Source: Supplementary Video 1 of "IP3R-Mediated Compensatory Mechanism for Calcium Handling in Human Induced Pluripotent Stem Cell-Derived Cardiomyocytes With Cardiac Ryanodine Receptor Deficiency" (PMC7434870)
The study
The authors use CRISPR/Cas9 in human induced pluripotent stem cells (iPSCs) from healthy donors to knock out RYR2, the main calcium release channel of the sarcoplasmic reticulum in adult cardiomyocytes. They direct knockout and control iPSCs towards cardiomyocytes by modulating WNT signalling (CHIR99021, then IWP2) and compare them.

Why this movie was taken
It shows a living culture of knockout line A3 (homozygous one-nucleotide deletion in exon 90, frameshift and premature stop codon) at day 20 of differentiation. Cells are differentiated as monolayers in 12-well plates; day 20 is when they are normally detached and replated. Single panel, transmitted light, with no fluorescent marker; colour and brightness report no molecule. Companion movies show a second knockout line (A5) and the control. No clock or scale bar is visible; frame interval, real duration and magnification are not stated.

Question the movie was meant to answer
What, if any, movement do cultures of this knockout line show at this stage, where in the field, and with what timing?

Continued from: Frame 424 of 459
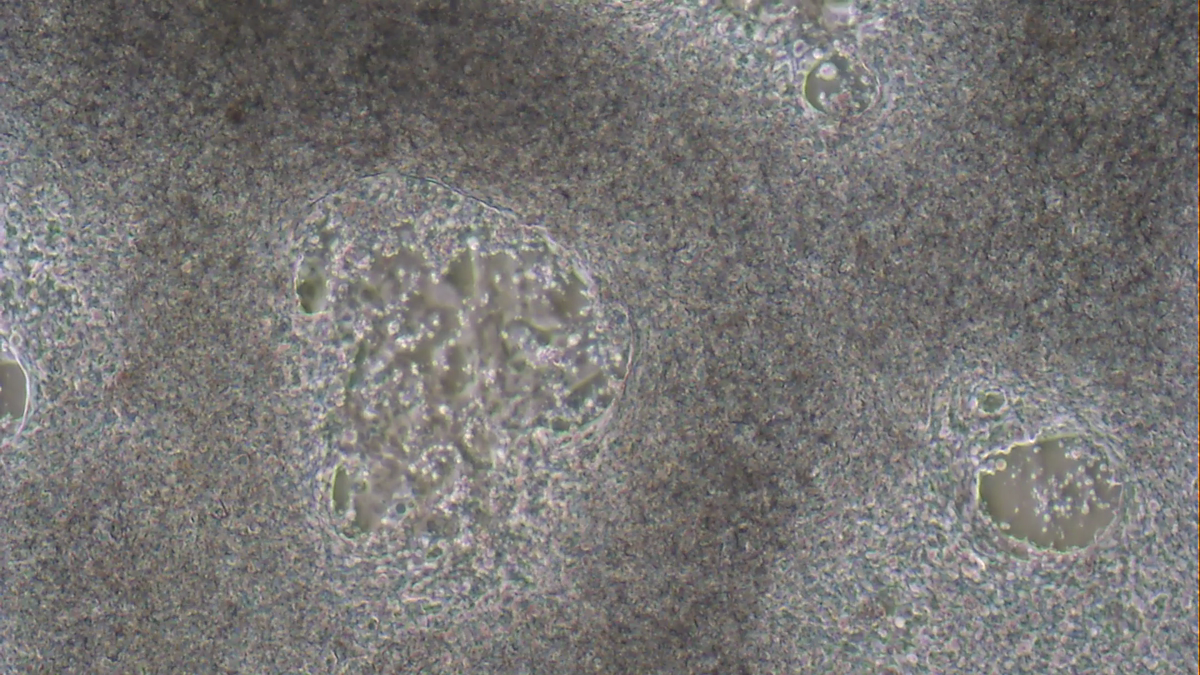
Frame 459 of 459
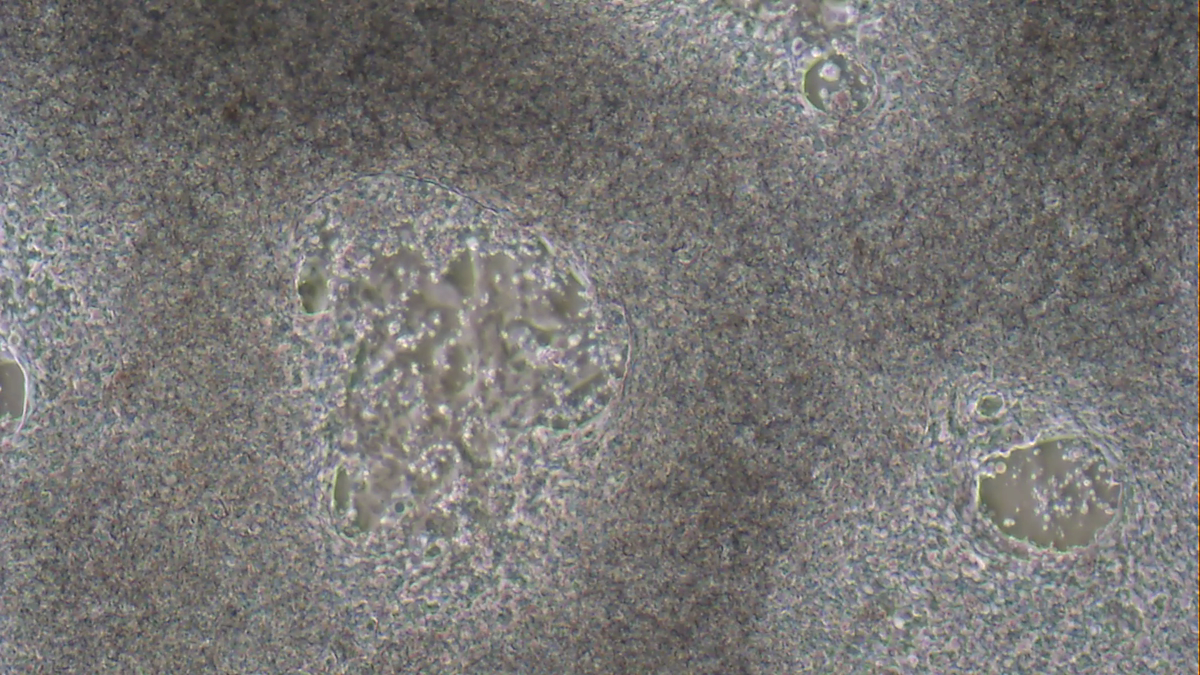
The knockout sheet relaxes, completing its eighth and last recorded twitch. On the far-gap side, the tissue reaches full shortening near frame 427, then lets the opening at the central gap's rim and the far gap slip apart almost completely by about frame 434 to 436. Across the central gap, the small opening moves back away from the upper gap, mostly by about frame 437, and the sheet then settles slightly and stays quiet to the end. A next beat, due near frame 477, would fall after the movie ends.

Line A3 at day 20 therefore beats steadily, with brief twitches of nearly the whole sheet about 55 frames apart and full rest between them. Excitation, shortening and calcium removal can evidently proceed without RYR2, if the frameshift abolishes the protein as expected. Surface calcium entry probably supplies much of each beat, with IP3 receptors or another RYR isoform possibly adding to it. Whether the beat is slower or weaker than normal cannot be judged without the control.

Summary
Day-20 RYR2-knockout cultures form a cohesive sheet, probably cardiomyocytes among less active cells, that beats rhythmically. Eight complete twitches start near frames 38, 93, 148, 203, 257, 312, 367 and 422, and a faint settling in the first 16 frames is probably the end of one before recording began. In each twitch nearly the whole sheet moves. Local shortening is about 1.5% both in the dense sheet between the upper gap and the gap with the small opening and in the tissue between the central gap and the far gap. Shortening takes about five frames, release about ten, and the sheet then rests for most of the 55-frame cycle. The pattern and size of movement are almost identical in all eight beats, with no fatigue and no contracture.

Probably, pacemaker currents trigger action potentials, gap junctions spread them, and calcium entering through L-type channels drives the sarcomeres, perhaps with IP3-receptor release. SERCA and sodium-calcium exchange would then clear the calcium. In mouse stem-cell-derived cardiomyocytes, loss of RYR2 slows but does not abolish beating, and blocking IP3 receptors slows it further (PMC6042741). The movie measures none of these molecules, nor confirms RYR2 loss.

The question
The movie answers this clearly. Line A3 makes small, repeated contractions that involve nearly the whole field, on both sides of the central gap in every beat; some rim movement, and the slight tugging of the loose cells in the central gap, is probably passive. Frames 43, 98, 152, 207, 262, 317, 371 and 426 lie at or within a frame of full shortening, and frames 132, 188, 243, 297 and 351 show rest. The movie's legend calls the beating spontaneous; the frames alone cannot exclude pacing.

The companion movies also beat regularly: the control about every 45 to 46 frames and knockout line A5 about every 33 to 34. If the frame rates match, which is not stated, A3 is slower and A5 faster than this control, so the three cultures show no consistent slowing. Size of movement cannot be compared without a known magnification, and one field per line does not measure weakness.

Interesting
First, the beat interval stays between 54.7 and 54.8 frames throughout, a spread near 0.1%. A very stable pacemaker may therefore not need RYR2 release. I am confident of the regularity over eight beats, but not of its mechanism. Longer timed recordings with HCN block (ivabradine), IP3-receptor inhibition or SERCA block could test it.

Second, the tissue shortens abruptly and releases more gradually. The sheet stays more than half shortened for about 11 frames in A3, about 12 in A5 and about 17 in the control. Missing store release could shorten the calcium signal, but different frame rates, beat rates or tissue stiffness could produce the same difference. Simultaneous calcium imaging and motion tracking in both genotypes at one known frame rate would separate these causes.

Third, the dense side starts to move one to two frames before the far-gap side in every beat. One excitation wave probably enters from the dense side and spreads around the central gap. I am confident of the order, less of its cause, because passive pulling and slower force build-up can also delay visible movement. Voltage-dye mapping at high frame rate, with and without a gap-junction blocker, could distinguish these.

